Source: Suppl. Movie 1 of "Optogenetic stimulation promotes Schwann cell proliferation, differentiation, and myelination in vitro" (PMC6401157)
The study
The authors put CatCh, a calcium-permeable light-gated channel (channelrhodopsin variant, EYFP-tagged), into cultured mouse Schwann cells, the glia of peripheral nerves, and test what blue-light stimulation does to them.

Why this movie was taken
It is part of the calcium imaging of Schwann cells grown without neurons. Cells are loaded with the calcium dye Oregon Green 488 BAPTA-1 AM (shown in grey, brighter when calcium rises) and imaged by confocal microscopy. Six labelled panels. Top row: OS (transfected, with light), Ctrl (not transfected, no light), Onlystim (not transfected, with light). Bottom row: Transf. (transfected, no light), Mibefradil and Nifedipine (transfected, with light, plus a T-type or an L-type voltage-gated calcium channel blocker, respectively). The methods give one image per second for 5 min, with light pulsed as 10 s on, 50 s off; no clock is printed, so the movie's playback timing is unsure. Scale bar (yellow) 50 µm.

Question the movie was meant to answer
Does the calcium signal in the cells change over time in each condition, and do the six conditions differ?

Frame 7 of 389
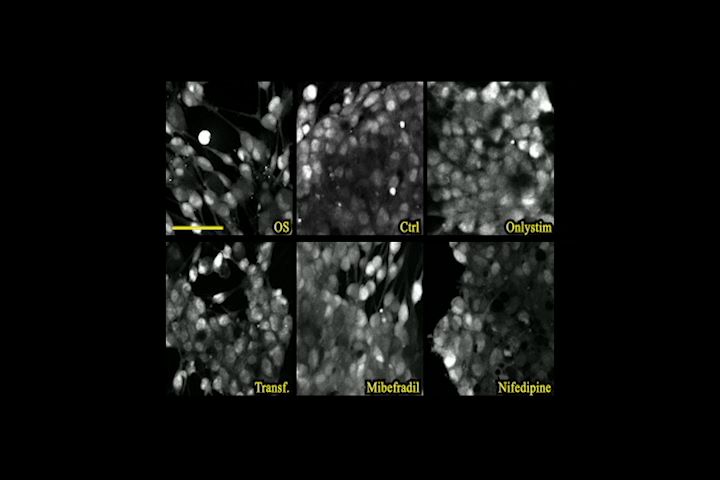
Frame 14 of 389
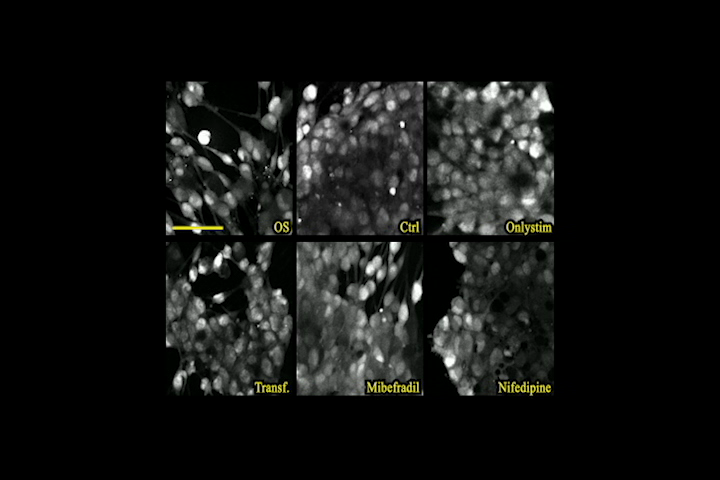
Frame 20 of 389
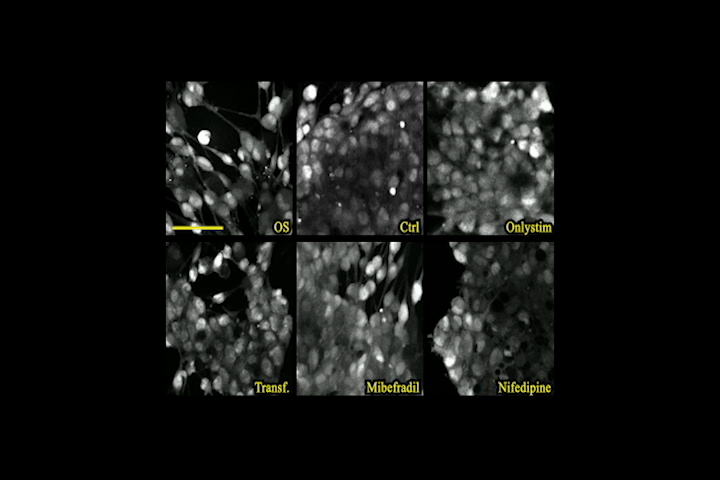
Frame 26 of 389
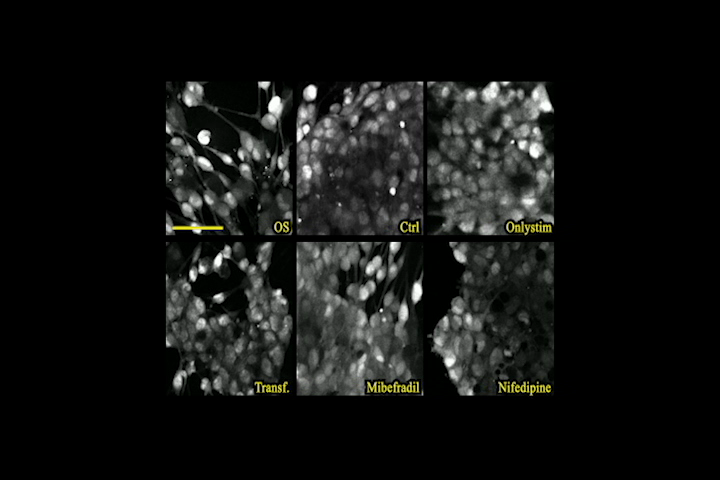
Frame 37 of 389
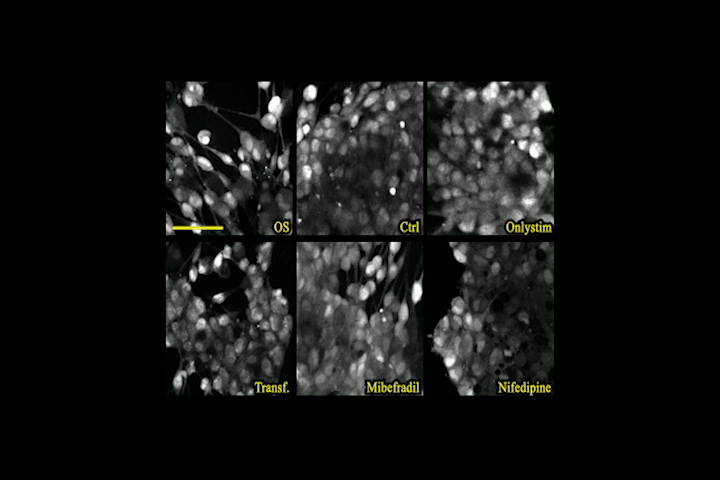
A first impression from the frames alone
A bursting cell precedes a calcium response that moves outward, so the OS response may be partly an injury signal. Seen: the rounded cell is smooth at frame 1, is notched with a dye haze at frame 7, and is cleft by frames 14-20. The spindle cell whose process reaches it rises at frame 14, nearby cells at frame 20, and cells up to about 70 µm away at frames 26-31. Most of the lower network stays out. My earlier measurement gave a rank correlation of 0.55 between distance and delay over 17 spots. Established: Schwann cells respond to ATP with a calcium peak, and ruptured cells release ATP. Inference: the feature that sets OS apart may be paracrine damage signalling rather than, or added to, CatCh gating. This is one event in one field, with onset timing good only to one image.

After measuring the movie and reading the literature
Glial calcium wave follows a bursting cell
In the one example recording of light-stimulated Schwann cells, a swollen cell bursts and leaks dye, and 15 of 43 measured spots, mostly around the leak, then brighten roughly from near to far, so this calcium response may largely be a reaction to a dying cell; the cause was not tested.

What cannot be tested comes first. These files have no pulse times, EYFP map, purinergic blocker or second stimulated field, so the cause is inferred from one event.

The sequence itself is clear. The movie is one looped 13-image clip. A round, saturated cell is intact in image 1. In image 2 it is notched and dye appears in the neighbouring gap; the plume then broadens from about 15 to 37 µm while the cell body empties. Calcium follows: a spindle cell pointing at the ruptured cell in image 3, another in image 4, and the cluster and pair across the gap in images 4-5. Of 43 spots, 15 respond early: 6 of 7 within 30 µm, 0 of 15 beyond 70. Among spots with dye haze, 12 of 15 respond; elsewhere 2 of 26. Haze still predicts response when distance is held, whereas distance adds nothing once haze is held.

Some measurements are less kind. Onset correlates with distance (rho 0.66 after dropping two doubtful late spots; 0.53-0.77 across methods) but not at a 6% threshold (0.20). A spot 64 µm away, with little haze, rises early. Response size does not fall significantly with distance. Bright processes could contaminate the haze measure. Other panels show scattered rises without any plume, up to 20 of 57 spots under thapsigargin plus caffeine, and a freely chosen origin fits U73433 well too. No other panel shows a plume.

The best account is that the lysing cell released something, most likely ATP, that its neighbours sensed. Schwann cells respond to ATP from damaged neurons. Direct CatCh gating should reach most cells of a culture like the one reported as 92% transfected, yet most of this field stays flat. Uneven expression, contact-borne spread, or a light pulse acting on both the burst and the neighbours remain possible.

The paper's text, as searched, does not mention the rupture. Figure 3a shows this field and circles the ruptured cell as one of three responders. By eye, both panels are post-burst, and the 'baseline' resembles the end of the movie while the 'peak' resembles an earlier image. For that cell, the apparent change would partly be dye loss. I could not measure the figure.

The pooled result from ten experiments is not overturned. Damage-triggered calcium waves are known in other cells; new here is a single case inside an optogenetic Schwann cell example. Decisive next: original 1 Hz data with pulse times, and stimulation with apyrase in fields lacking rounded cells.

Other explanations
1. Direct CatCh gating with uneven expression, by chance strongest around the gap: about 12%. For: light and CatCh present; per-cell EYFP unknown; other light-stimulated panels have scattered risers; the early riser at 64 µm. Against: onsets spread over images 2-7, 12/15 v 2/26 split by haze, most spots flat.
2. Spread through contacts or gap junctions from the burst cell: about 10% as the main route, possible contributor. For: the first responder's process points at the burst cell; fine processes light up. Against: 12/15 haze-exposed spots respond, including across the gap.
3. Haze contaminating the regions: below 3% for somas (gain 60-100 v about 10 levels); real for thin processes, and the opposite contamination (cells into haze) weakens the haze test.
4. Focus, illumination or playback artefact: below 3%; a static cell only declines, 220 to 187.
5. Reversed playback: below 2%; the plume would have to concentrate.
6. A light pulse both bursts the cell and primes its neighbours: cannot be excluded.

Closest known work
Nearest opened: PMC5451166. Same: ATP from damaged cells evokes Schwann cell calcium spikes, strongly reduced by apyrase. Differs: neurons are the source, antibody plus complement, no spread from a single Schwann cell.
PMC7928400 (opened): Schwann cells respond to a laser shockwave; contents of damaged cells are suggested to contribute. Source not isolated.
PMC5640625 (opened): astrocyte waves by gap junction near, diffusing ATP farther. Different cell and trigger.
PMC12471282 (opened passages): review citing the source paper; passages read do not question this recording.
PMC13738708, PMC6946540, PMC5260891: abstracts only.
Left as new: one case of a Schwann cell bursting before the response in an optogenetic example recording, and the apparent post-burst baseline in its figure. Search covered PMC titles and abstracts only.

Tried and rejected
Loops as repeats: one clip. Movie 2 OS as a second field: same recording. Haze as light leak: it expands radially. Haze as cause of soma rises: too weak. Two late spots: removed, rho falls from 0.77 to 0.66. Distance as the predictor: no effect once haze is held. Origin scan as proof: weak alone, since the best-origin rho is 0.87 in OS but also 0.77 in U73433 (9 spots), 0.53 and 0.51 in two thapsigargin panels and 0.37 in the third, so a freely chosen origin fits many panels; the plume, not the scan, identifies the source. Plume as a clock: two models disagree; no wave speed claimed. Figure baseline as a pre-burst image: unlikely from spindle/static brightness.

